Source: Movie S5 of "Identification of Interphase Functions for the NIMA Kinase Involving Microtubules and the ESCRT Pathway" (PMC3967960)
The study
The authors ask whether the protein kinase NIMA, known for its role in mitosis, also does anything during interphase in the filamentous fungus Aspergillus nidulans. They combine genetics with live-cell confocal imaging of growing cells.

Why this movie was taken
It is the wild-type control, to be compared with cells carrying the temperature-sensitive nimA7 mutation. The cell is filmed live at 35°C, a temperature at which nimA7 cells have only partial NIMA function. It carries GFP-tubulin (microtubules) and EB1-CR, the microtubule plus-end binding protein EB1 tagged with the red protein chRFP (growing microtubule ends). Three unlabelled views of the same cell are stacked: two greyscale, then a colour merge, presumably with GFP-tubulin green and EB1-CR red. Which greyscale view is which channel, and which end is the cell tip, are not labelled. Stated interval 0.86 s and length 3.3 min; the file's 200 frames at that interval would give about 2.9 min. No scale is given for the movie.

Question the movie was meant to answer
How do EB1 and the microtubules behave over time in a wild-type cell at 35°C, in particular near the cell tip?

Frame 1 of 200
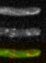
A hyphal cell of *A. nidulans* grows by adding membrane and wall at its tip, supplied by vesicles that motors carry along microtubules. In this fungus most interphase microtubules near the apex are known to point their plus ends toward the tip, where they grow, pause and shrink back. EB1 binds the growing end, so an EB1 spot marks tubulin being added, and its loss usually means growth has stopped. This wild-type cell sets the normal pattern against which partial loss of NIMA function will be judged.

The rounded end is probably the growing tip, since the cell continues out of view at the other end. The view with continuous filaments fits GFP-tubulin and the spotted one EB1, which the merge supports. The cell appears to be in interphase: cytoplasmic microtubules run lengthwise and no spindle is evident, although only part of the cell is visible. One strong microtubule, or a bundle, follows the cortex on one side and curves into the apex, with EB1 concentrated near its end there, as expected if plus ends are growing or have just arrived. Another EB1 patch sits just behind, where tubulin is also bright, perhaps at overlapping microtubules, and smaller spots lie farther back. A single frame cannot show which way these ends are moving.

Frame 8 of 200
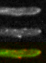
Microtubules are growing toward the rounded end, which supports the plus-end-out arrangement and the identification of that end as the tip. Over about 6 s, EB1 spots along both sides of the cell advance steadily tipward, and the one on the side opposite the cortical bundle covers more distance, so individual ends are adding tubulin at different rates. On the bundle side, two neighbouring EB1 spots converge into one brighter spot that keeps moving. Probably two plus ends are running close together, though overlap in projection would look the same.

At the apex, the two initial EB1 patches fade within a few frames and the bright tubulin there weakens, as if those ends stopped growing and shortened or slipped out of focus. EB1 then spreads as an apical haze and, by the latest frame, sharpens into a compact spot at the extreme tip, with tubulin brightening just behind. One or more new plus ends have probably reached the apex.

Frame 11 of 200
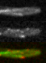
EB1 leaves the tip, and the tubulin there weakens at about the same time, while other microtubules grow in behind it. Over about 2.6 s, EB1 at the apex weakens, spreads and disappears, so the visit was brief. Apical tubulin falls over the same frames, so this visit does not show which goes first. In the latest frame the tip-facing stretch of the cortical filament dims all at once, over a distance that a growing end takes about 10 s to cover. Catastrophe, the switch to shrinkage when the stabilizing GTP-tubulin cap is lost, would have to be very fast to do that. A filament that bends or leaves the focal plane explains it at least as well, although the EB1 spot on the same cortex stays sharp.

That spot now caps the filament that remains bright, marking a younger plus end that had been growing alongside the older microtubule. It and the spots on the opposite side advance tipward by similar distances, so this interval shows little difference in growth rate. Growth therefore continues on both sides, whatever became of the older polymer.

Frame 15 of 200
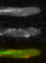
The younger microtubule on the bundle-side cortex keeps growing toward the tip. Its tubulin dims by about a fifth within one frame, about 0.9 s, but its EB1 spot dims in the same frame, so a brief focus change explains this better than loss of polymer. After that the filament holds its brightness, and its forward edge moves tipward with the EB1 spot over the full 3.4 s. This is good evidence that the spot caps that filament, which lengthens at about one cell width in 6 s. Ahead of it the cortex stays dim, so the older polymer has not been replaced there. The tip outline also draws back slightly, so a small shift of the cell or of focus may have helped to hide it.

On the opposite side, the foremost EB1 spot advances about as far as the bundle-side one, while the spot behind it covers roughly half that distance. None has reached the apex, which lacks a compact EB1 spot. The thick tubulin bundle farther back persists, so the loss is confined to the dynamic, tip-facing part of the array.

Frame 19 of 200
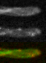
Plus ends keep reaching the apical region one after another, while at least one behind them appears to pause and stop. On the side opposite the cortical bundle, the foremost EB1 spot blurs as it nears the tip, and a broad EB1 patch then fills the extreme apex, most likely this end arriving, though other ends could contribute. The bundle-side spot keeps advancing and is now just behind the tip, closely followed by a second spot from deeper in the cytoplasm that converges on it.

The lagging spot opposite the bundle, already slow earlier, stays in place for about 2 s and fades, while another spot from behind advances steadily to almost the same place. The fading fits a pause followed by EB1 loss, although the two signals may merge. Tubulin now brightens along the cortex near both advancing spots, consistent with newly added polymer. Microtubules sharing one cytoplasm thus still switch independently, keeping tracks to the tip renewed.

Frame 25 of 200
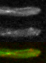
Plus ends on the two sides of this tip are behaving differently. Opposite the cortical bundle, an end nearly pauses with its EB1 still bound. The spot there creeps for about 2.6 s with tubulin at the same place, so I should correct my last note: pausing there need not have meant losing EB1. It then appears to leap tipward, and by the latest frame a filament lies behind an EB1 spot near the apex. Each leap is several times the usual step of other spots, probably too fast for tubulin addition. A different plus end coming into focus, or a microtubule sliding, is likelier than a sudden growth burst.

On the bundle side, the paired EB1 spots advance slowly, merge and then disperse just behind the tip, fitting ends that slow or stop there. A small spot at the apical cortex may be one of them arriving. Farther back, EB1 spots still advance beside the bright bundle, so more ends are following.

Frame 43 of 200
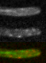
The two sets of plus ends near the tip now finish their run, and a fresh set replaces them within about 15 s. On the side opposite the cortical bundle, the EB1 spot barely advances for about 2.6 s, then moves on. It and a bundle-side spot close on the apex, where EB1 gathers into one compact spot and is gone about 2.6 s later. Apical filaments also become less distinct, which fits convergence of plus ends at the tip, then catastrophe.

Farther back, the bright bundle lengthens behind an EB1 spot at its leading end. That spot slows before disappearing, and the bundle then dims and shortens, so growth apparently also ends well short of the tip.

EB1 spots briefly become scarce, but a spot on the bundle-side cortex keeps a steady pace, arguing against a complete loss of focus. A second follows it at similar speed, and others reappear nearer the tip, so polymerization resumes quickly.

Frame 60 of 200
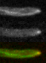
The plus ends are converging on the apex again, and this time both tubulin and EB1 build up there. Over about 15 s, EB1 near the tip first spreads into a weak haze, then gathers into one compact apical spot that still brightens over the last 2.6 s. Microtubules along both sides now meet at this spot. Several ends have probably arrived together without having collapsed yet; in *A. nidulans*, the cell-end protein TeaA, carried to the tip on growing plus ends, is known to help guide them there (PMC4860496).

One bundle-side EB1 spot advances at a nearly constant pace, weakening late, and a brighter cortical filament now lies along its path, fitting sustained polymerization. The bundle farther back also extends tipward again.

On the opposite side, one EB1 spot moves steadily away from the tip for about 10 s, visible in every frame, at about the pace of the tipward spots, until it passes out of view at the rear. It is most likely a single end on a microtubule of reversed polarity, which qualifies the plus-end-out picture. As the two cross, another EB1 spot starts tipward on that side, more slowly, and stalls.

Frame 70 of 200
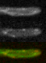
The apical cluster of plus ends is breaking up, as before, and this time growth restarts behind it before it has gone. EB1 stays compact at the extreme tip for about 2.6 s, fades over the next few seconds and is gone by the latest frame. Tubulin there outlasts the strong EB1 signal, then its brightest part lies behind the apex, fitting cap loss followed by shrinkage.

Meanwhile, the EB1 spot that had stalled opposite the cortical bundle resumes and advances tipward at a nearly constant pace, with tubulin along its path, so its stall was a pause of about 5 s. Another appears just behind the apex on that side but advances more slowly and broadens, probably an end slowing near the tip. A bundle-side spot barely moves for about 4 s, so it may also be paused.

Farther back, the bright bundle has shortened or dimmed, and EB1 now marks its front, suggesting regrowth. No new rearward-moving spot appears, so reversed microtubules are probably few.

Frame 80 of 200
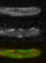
One plus end completes its run to the apex while others grow in behind it. The end I described as slowing just behind the tip, opposite the cortical bundle, had not stopped: its EB1 reaches the extreme tip within about 2.6 s and is gone soon after, while tubulin there briefly brightens and later weakens. This fits cap loss before shrinkage, though the shrinking end is not resolved.

The next EB1 spot on that side keeps a nearly constant pace, about one cell width in 7 s, and a tubulin filament becomes distinct behind it, with the spot at its front. This is good evidence that the spot caps a growing polymer. The seemingly paused bundle-side end also moves tipward, more slowly overall, so its stall was temporary.

Farther back, the bundle loses the EB1 at its front and then dims, probably by shortening or leaving focus. Several EB1 patches appear in the rear, and another spot appears near the apex without a traceable approach. More ends seem to be growing now than at the earlier apical convergence.

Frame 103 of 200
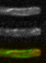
The tip completes another cycle of plus-end arrival and loss, and a second group of ends follows within about 20 s. The two leading ends opposite the cortical bundle probably supply the first visit: EB1 spreads along the apical cortex, dims, then sharpens into one compact spot where tubulin brightens. Some 3 to 4 s later that EB1 has gone, but the apical tubulin is still bright and fades only afterward, again fitting cap loss before shrinkage.

Behind them, a spot on the same side closes on the tip, joined by one from deeper in the cytoplasm, so apical EB1 is rebuilding, though still as separate patches. The bundle-side spot weakens and stalls for about 6 s, after which a faint spot moves on from the same place at the usual pace, so this looks like a pause, not a slower microtubule.

Farther back, opposite, EB1 stays almost in place for about 10 s where the bundle is bright, so ends may pause or microtubules may start there. The oblique bundle then brightens, with EB1 ahead of its brightest part, suggesting that polymer is being added or that microtubules are bundling there.

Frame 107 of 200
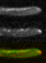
The plus ends that were closing on the apex now meet there. Within about 1.7 s the separate EB1 patches merge into an arc along the apical cortex, then into one compact spot, which stays and brightens to the latest frame. Tubulin strengthens just behind it, so the ends have probably arrived with growing caps still bound, and the loss seen after earlier visits has not begun.

Opposite the cortical bundle, the EB1 spot ahead of the oblique bundle moves tipward at a nearly constant pace, showing sustained polymerization. More EB1 spots follow it, the rearmost also advancing, so the next arrivals are already growing. The oblique bundle now lies nearly parallel to the cortex, perhaps through sliding or bending.

The bundle-side filament fades abruptly just as the blunt apex appears pointed. A wall is unlikely to reshape within one frame, so a focus shift may explain both, and may exaggerate the apical EB1 gain; I would not call this catastrophe.

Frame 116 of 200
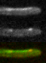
The plus ends gathered at the apex have now ended their visit. Their EB1 weakens within about 1.7 s and is nearly gone by 3.4 s, while tubulin there is still bright and fades over the next few seconds. The order again fits cap loss, then shrinkage. The apex regains its blunt outline as the tubulin fades, so a focus change may contribute to that fading, but the EB1 loss came earlier.

Opposite the cortical bundle, the next plus end hesitates briefly, then advances tipward with slight acceleration as its EB1 brightens. By the latest frame a strong, continuous filament ends at this spot, so it probably caps a growing polymer that is replacing the one lost ahead. Behind it, two EB1 spots merge and advance at less than half that speed, at the front of a bright tubulin patch.

The bundle-side filament does not return with the blunt outline, so it did not merely dip out of focus for a moment. It had vanished along most of its rear stretch at once, though, which plus-end shrinkage alone would not do, so lasting displacement from the focal plane, or breakage, probably contributes.

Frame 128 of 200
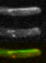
The leading plus ends opposite the cortical bundle reach the shoulder of the tip and slow there, leaving a well-built track behind them. Their EB1 spot brightens, then splits within about 1.7 s into a leading and a lagging part, so it probably held at least two ends growing side by side. EB1 advances a little farther, weakens and spreads near the apex. The tubulin filament meanwhile extends to the shoulder and is brightest there in the latest frame, so these ends seem to be losing their caps before any polymer is lost; shrinkage has not begun.

Behind them, the slow EB1 patch at the bright tubulin makes little net progress and becomes streaky, probably several paused or overlapping ends.

The bundle side is repopulated. A faint EB1 spot moves unevenly tipward and inward from that cortex, and another brightens as it advances farther back. No strong filament has re-formed there, so these may be single, young microtubules replacing the lost one.

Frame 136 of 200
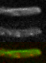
The leading plus ends opposite the cortical bundle have finished their visit, and their polymer is now being lost. EB1 moves from the shoulder to the extreme apex within about 3.4 s and then fades. The tip-facing filament dims mostly afterward, and its bright portion now ends well behind the shoulder, though some tubulin remains at the apex. This again fits cap loss before shrinkage.

On the bundle side, a new EB1 spot emerges from deeper cytoplasm, behind the fading earlier one, and brightens as it advances tipward and toward that cortex. The spot behind it slows after about 2.6 s and broadens. A streak of EB1 and faint tubulin links it briefly to the bright bundle, so this microtubule may be crossing the cell.

Farther back, opposite the bundle, one EB1 spot moves steadily away from the tip for about 5 s while another, on the bundle side, advances. It is fainter than the earlier rearward spot but as regular, so a minority of microtubules probably grow away from the tip in this part of the cell. In the related fungus *Neurospora crassa*, EB1 also moves mainly tipward, with some rearward comets (PMC3741187).

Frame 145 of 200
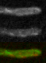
The tip-facing filament opposite the cortical bundle is now lost, while the supply of growing ends shifts to the bundle side. That filament stays distinct for about 5 s after EB1 left its end. A gap then opens toward the rear while a brighter stretch remains ahead, and by the latest frame both are indistinct. Plus-end shrinkage alone should remove the tipward part first, so bending out of focus, sliding or breakage probably contributes. The rear bundle also swings obliquely toward the bundle-side cortex, and an EB1 spot that has advanced from farther back now lies at its front.

On the bundle side, the middle EB1 spot resumes its advance, then slows, as tubulin brightens behind it; its earlier slowing was therefore a pause. The leading EB1 signal progresses unevenly and stretches just behind the tip, probably as several staggered ends. Some apical tubulin persists without a clear EB1 spot, perhaps paused or uncapped ends. The rearward-moving EB1 spot carries on for about 2 s and passes out of view at the rear.

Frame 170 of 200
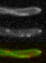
The apical array is lost and then rebuilt from the side opposite the cortical bundle. The leading bundle-side end first completes its run: its EB1 reaches the extreme tip within about 1.7 s and is nearly gone by about 5 s, with no bright filament left behind it. Apical tubulin fades as this end arrives, so the older polymer there without EB1 was probably shrinking or leaving focus, not paused. On the opposite side, EB1 then moves from behind the shoulder to the extreme tip over about 11 s, ahead of a lengthening filament that now reaches a compact apical EB1 spot.

On the bundle side, an EB1 spot that had come from the rear keeps a steady run for about 17 s, then slows to about half its pace as tubulin thickens behind it; it now sits at the bundle's front, with a second spot trailing. Its slowing may reflect pausing while microtubules bundle.

In the rear, opposite, an EB1 spot moves in from farther back and then stays almost in place for about 14 s, close to where EB1 lingered before and tubulin is often brightest. This could mark a paused cluster, successive ends passing one site, or a nucleation site; the frames cannot distinguish these.

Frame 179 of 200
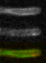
The microtubule that rebuilt the apical array ends its visit, and growing ends on the bundle side now take the lead. Apical EB1 weakens within about 0.9 s while tubulin there stays bright. By about 4 s both are indistinct, again fitting cap loss, then shrinkage. The tip also turns from pointed to blunt, so a focus change may exaggerate the tubulin loss, but EB1 dimmed first.

On the bundle side, the leading EB1 spot advances, dims and nearly stalls for about 1.7 s, then brightens and resumes at about the usual pace to just behind the shoulder. The trailing spot is no longer separate, so the ends may have converged. Tubulin now extends tipward behind the spot, evidence that this bundle includes growing polymer. Opposite, a weaker EB1 patch advances roughly abreast.

The rear EB1 that had stayed in place shifts tipward and inward, then disperses. Paused plus ends that resumed growth would do this, and so would new ends leaving a fixed nucleation site.

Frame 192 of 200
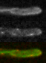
Plus ends from both sides of the cell supply a longer visit to the apex, and the next wave is already growing behind it. The leading bundle-side EB1 spreads from the shoulder to the extreme tip, while EB1 opposite approaches the other shoulder. A compact apical patch then forms and persists, in changing shape, for several seconds, probably because staggered ends arrive in succession. Tubulin becomes brightest there late, and by the latest frame EB1 has weakened while tubulin remains, so cap loss may be starting; shrinkage is not evident.

On the bundle side, a new EB1 spot advances tipward and brightens, with tubulin along its path. It covers ground two to three times as fast as most other spots in this cell, so a microtubule sliding toward the tip, or several ends coming into focus in turn, may add to polymerization.

Farther back, an oblique EB1 streak divides into two groups that advance along opposite cortices, the one opposite the bundle faster. Tubulin forks there too, so microtubules leaving one bundle splay apart, perhaps around a nucleus, which is not labelled.

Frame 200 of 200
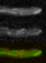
The apex receives another growing plus end almost as soon as the previous EB1 weakens. The bundle-side EB1 spot runs along the cortex to the tip within about 2.6 s, and by 3.4 s it is a compact apical spot at the end of a continuous, brightening filament. EB1 then falls sharply within 0.9 s and thins to a weak streak, while apical tubulin stays bright, again fitting cap loss before polymer loss.

The filament fades behind a short, bright apical stretch. Plus-end shrinkage would remove the tipward part first, so the rear has probably left focus, as the newly pointed apex suggests, or the filament has bent or broken. Catastrophe is not yet visible.

Farther back, the two splayed EB1 groups advance more slowly, become linked by an oblique streak and broaden, while another spot follows from the rear. The movie therefore ends with this wild-type tip still cycling: brief EB1 visits, with replacement ends behind.

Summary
A hyphal tip uses microtubules as tracks for the vesicles that build new wall. In this wild-type cell, plus ends carrying EB1 grew mostly toward the apex, usually at about one cell width in 6–9 s, reached it, lost EB1 and were replaced from behind. The cell looked to be in interphase throughout, with no spindle in view.

By the stated interval, EB1 left the apex within the first 9 s, and further ends arrived from about 15 s. EB1 then gathered into a compact apical spot at about 28 s, 46–54 s, 77 s, 89–93 s, 126 s and 144 s, each time dispersing within seconds. At the clearest visits apical tubulin faded about 2–4 s after EB1, which fits loss of the GTP cap before shrinkage.

The supply alternated between the two cortices. The filament opposite the original bundle was lost by about 124 s and rebuilt by 145 s. A longer visit followed at about 155–164 s, and a replacement end reached the tip by about 168 s, losing most of its EB1 as the movie ended.

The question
EB1 rides growing plus ends tipward as discrete spots, gathers briefly at the apex and leaves, often before the tubulin there fades. Ends also pause or lose EB1 short of the tip, and they switch independently. EB1 advances at the front of a distinct filament around frames 12–19, 80, 116 and 170. Arrival followed by EB1 loss is clearest in frames 54–70, 88–98, 104–116, 164–179 and 192–200.

The movie answers this clearly for EB1's repeated apical visits, but only partly for microtubules. Shrinking ends are unresolved, and two sudden tubulin losses along the bundle-side cortex (frames 11 and 105) happen over a long stretch at once, so displacement or focus probably contributes. It shows one cell and no nimA7 cell, so it cannot show what NIMA does.

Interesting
EB1 leaves the apex up to several seconds before tubulin fades (frames 60–70, 90–98, 107–113 and 168–175). Ends may pause uncapped at the cortex, perhaps held there, before shrinking. I am fairly confident of the order at these visits, though not at all of them, and not of the cause. Faster imaging through the whole tip depth, with and without TeaA or the kinesin KipA, would test this.

Two EB1 spots behind the tip move steadily rearward until they leave the view (frames 43–55 and 130–138), at about the tipward pace. A minority of microtubules are probably reversed; in *Neurospora crassa*, EB1 comets also move both ways, though mainly tipward (PMC3741187). I am fairly confident of the motion, less so of the polarity. EB1 also lingers three times near one rear site (frames 80–92, 107–122 and 153–172), where tubulin is often brightest, perhaps a nucleation site, a pause site or a nuclear margin. Imaging γ-tubulin and nuclei would help.

The apex advances only slightly in about 3 min, despite repeated visits. Microtubule cycling may therefore not require fast extension. My confidence is low, because stage drift or cropping could hide growth. Imaging a fixed wall landmark and a vesicle marker would relate visits to secretion and elongation.

